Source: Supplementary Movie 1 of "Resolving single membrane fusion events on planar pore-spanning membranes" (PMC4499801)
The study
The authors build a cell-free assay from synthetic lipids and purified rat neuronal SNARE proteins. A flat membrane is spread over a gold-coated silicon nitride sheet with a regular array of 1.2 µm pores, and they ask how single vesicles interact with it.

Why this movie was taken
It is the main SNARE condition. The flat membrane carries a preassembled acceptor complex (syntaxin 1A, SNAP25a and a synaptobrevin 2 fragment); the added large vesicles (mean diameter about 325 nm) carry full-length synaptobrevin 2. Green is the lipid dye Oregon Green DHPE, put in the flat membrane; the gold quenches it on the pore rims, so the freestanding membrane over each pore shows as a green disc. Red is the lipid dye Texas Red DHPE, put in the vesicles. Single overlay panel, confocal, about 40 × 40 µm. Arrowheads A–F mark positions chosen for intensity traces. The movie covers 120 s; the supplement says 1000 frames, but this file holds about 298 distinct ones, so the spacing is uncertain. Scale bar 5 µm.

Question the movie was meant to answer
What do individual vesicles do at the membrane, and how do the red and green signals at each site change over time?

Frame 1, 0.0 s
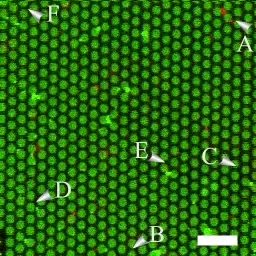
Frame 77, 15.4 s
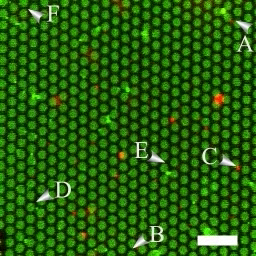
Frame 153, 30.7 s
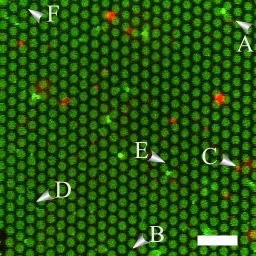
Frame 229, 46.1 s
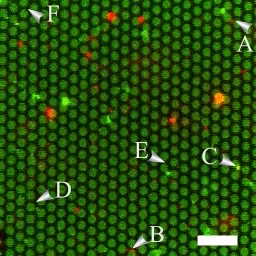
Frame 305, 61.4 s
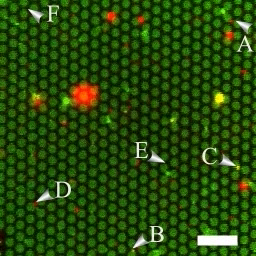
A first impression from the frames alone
Visible mergers look too small to explain the large Oregon Green loss of the sheet. Frames: the pore-spanning membrane dims strongly from start to end (about 55% in the notes), against about 3% in the blocked-acceptor movie. Inference from the background values: a 325 nm vesicle has about 0.33 µm² of surface, so about 30 mergers bring roughly 10 µm² to a field of about 1600 µm². Even with a few large vesicles, delivered Texas Red should be diluted about a hundredfold, which should give little energy transfer unless the vesicles were heavily labelled. If illumination matched the blocked movie, something else removes donor signal. Candidates are many mergers too small or fast to resolve, mergers before the movie, unequal bleaching, or focus drift. Silent fusion of small vesicles would mean that counting visible spots misses most events.

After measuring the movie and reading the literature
Membrane dimming looks like bleaching, not hidden fusion
The green membrane loses about half its brightness in two minutes while the mergers that can be seen remove only about a twentieth of the field's signal; the missing part fits dye bleaching better than unseen fusion, although the deciding control, a sheet without vesicles, does not exist.

No sheet was filmed at this laser power without vesicles, so the cause of the fading cannot be proved here. What follows concerns one movie.

The fading is real: pore green falls 53% in 120 s, against 3.5% in the blocked movie.

I measured the visible mergers instead of estimating them. In 6 of 8 strong mergers a dark ring spreads through the surrounding sheet, 13-19% beside the vesicle and 1-4% at 5-8 um, later with distance. Red rises in the ring in 14 of 15 clear-halo events, by about one level per green level lost, as outward-moving Texas Red lipid should produce. In Movie 2, 0 of 100 random sites give such a dip; in Movie 1, 7-9 of 100 do, so weak single events are not secure. By my dilute two-dimensional estimate (5 nm transfer distance, 1 mol% dye) a 325 nm vesicle gives about 0.25 um2 of equivalent loss; the six largest events give 5.0-7.9, so they were probably unusually large (inference). All 46 candidates sum to 82 um2, 4-5% of the field, perhaps 10% allowing for truncation. The reader's shortfall stands.

What fills the gap? Hidden fusion should carry the same colour signature as visible fusion. Instead, spot-free red falls in 61 of 61 pore tiles, and falls more where green falls more. Taking that slope as green leaking into red, transfer of every kind explains about 14-18% of the loss; the wider range of leaks tried gives 2-27%. The central value is close to what visible mergers already supply. The authors' unmixed traces agree: green falls at six of six sites while pre-docking red is flat at the four where it can be read best. Loss begins at the first frame, and is worst to the left where a dark patch corner lies. The paper's FLIP shows bleaching drains a connected patch.

Several results go the other way. Rim red rises, which at face value implies 34-48% transfer, though clipping and compressed colour undermine it. The tile fits leave an even red gain of 11-15 levels. Modelling needs about tenfold different bleach rates in the two movies, while signal-to-noise supports only about threefold more detected signal. Docked-vesicle bleaching is inconsistent. The zoom also differs, so Movie 2 is not a matched control despite 'same conditions'. Other published SNARE traces barely dim, so dimming does not simply follow active SNAREs.

Seen: dimming, halos, budget, colour mismatch. Untested: bleaching as main cause (75%). Silent fusion as majority cause is unlikely (12%). The same group (PMC8071798) later reported that some apparent detachments were missed fusions.

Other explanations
Hidden or very small mergers as majority cause: about 12%. For: rim red rise; positive tile intercepts; blocked movie does not dim; the group later found that one-step red losses are quick fusions (PMC8071798). Against: 2-27% total transfer by colour, red falling in 61 of 61 pore tiles, flat red traces. The rim is suspect because 5% of red pixels start clipped at 0 and compressed colour spreads pore green (inference).

Visible mergers alone: <3%. 4-5%, perhaps 10%, of the field measured against 53-61% lost.

Mergers before the movie: <3%; they lower the start, not the ongoing slope.

Focus drift or gain change as majority: about 7%; no gross loss of lattice harmonics and a graded map argue against, not excluded.

Oregon Green drawn into hemifused vesicles: minor, <3% as majority. It may contribute to halos, but red rises in them (14 of 15) and the dip precedes the spot's green rise.

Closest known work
Nearest opened: PMC4499801 (source). Same movie; plots the decline, shows one local transfer dip, and shows by FLIP that bleaching drains connected patches. It does not budget the loss or measure halos.
PMC8071798 (opened by passages; same group, 2020): says the 2015 work overestimated detachment because red-only one-step losses were quick fusions; describes the green dip and red spike as transfer; 1 mol% Texas Red and Atto488 in follow-up. Difference: visible docked vesicles, not unresolved ones; I found nothing on whole-sheet dimming.
PMC9269098 and PMC7031292 (openings only, not opened): fluorescence loss in photobleaching in cells; probe asymmetry in SNARE lipid mixing. Background only.
Left as new: a per-event measurement of how far and how much delivered acceptor dims the sheet, and the resulting budget. The bleaching itself is ordinary.

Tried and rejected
Rim-red rise as proof of accumulated Texas Red: unsafe, clipping and colour spread, but reported as contrary evidence. Unmasked tile correlation (Spearman 0.45): replaced by spot-masked regression. Low-frequency leak regression (slopes 0.74, 0.36): background-contaminated. Patch size alone: fails. Docked-red bleach rates: hand-placed spots in a check were mostly mislocated; an automated search gave 190 overlapping, non-independent windows including image-edge sites, with output cut off, so not used. My earlier statements that random sites give no halo, and that the six largest are 5.6-7.9, were wrong and are corrected. The reader's hundredfold-dilution argument holds for the field but not within micrometres of large mergers. Two literature searches found nothing closer.

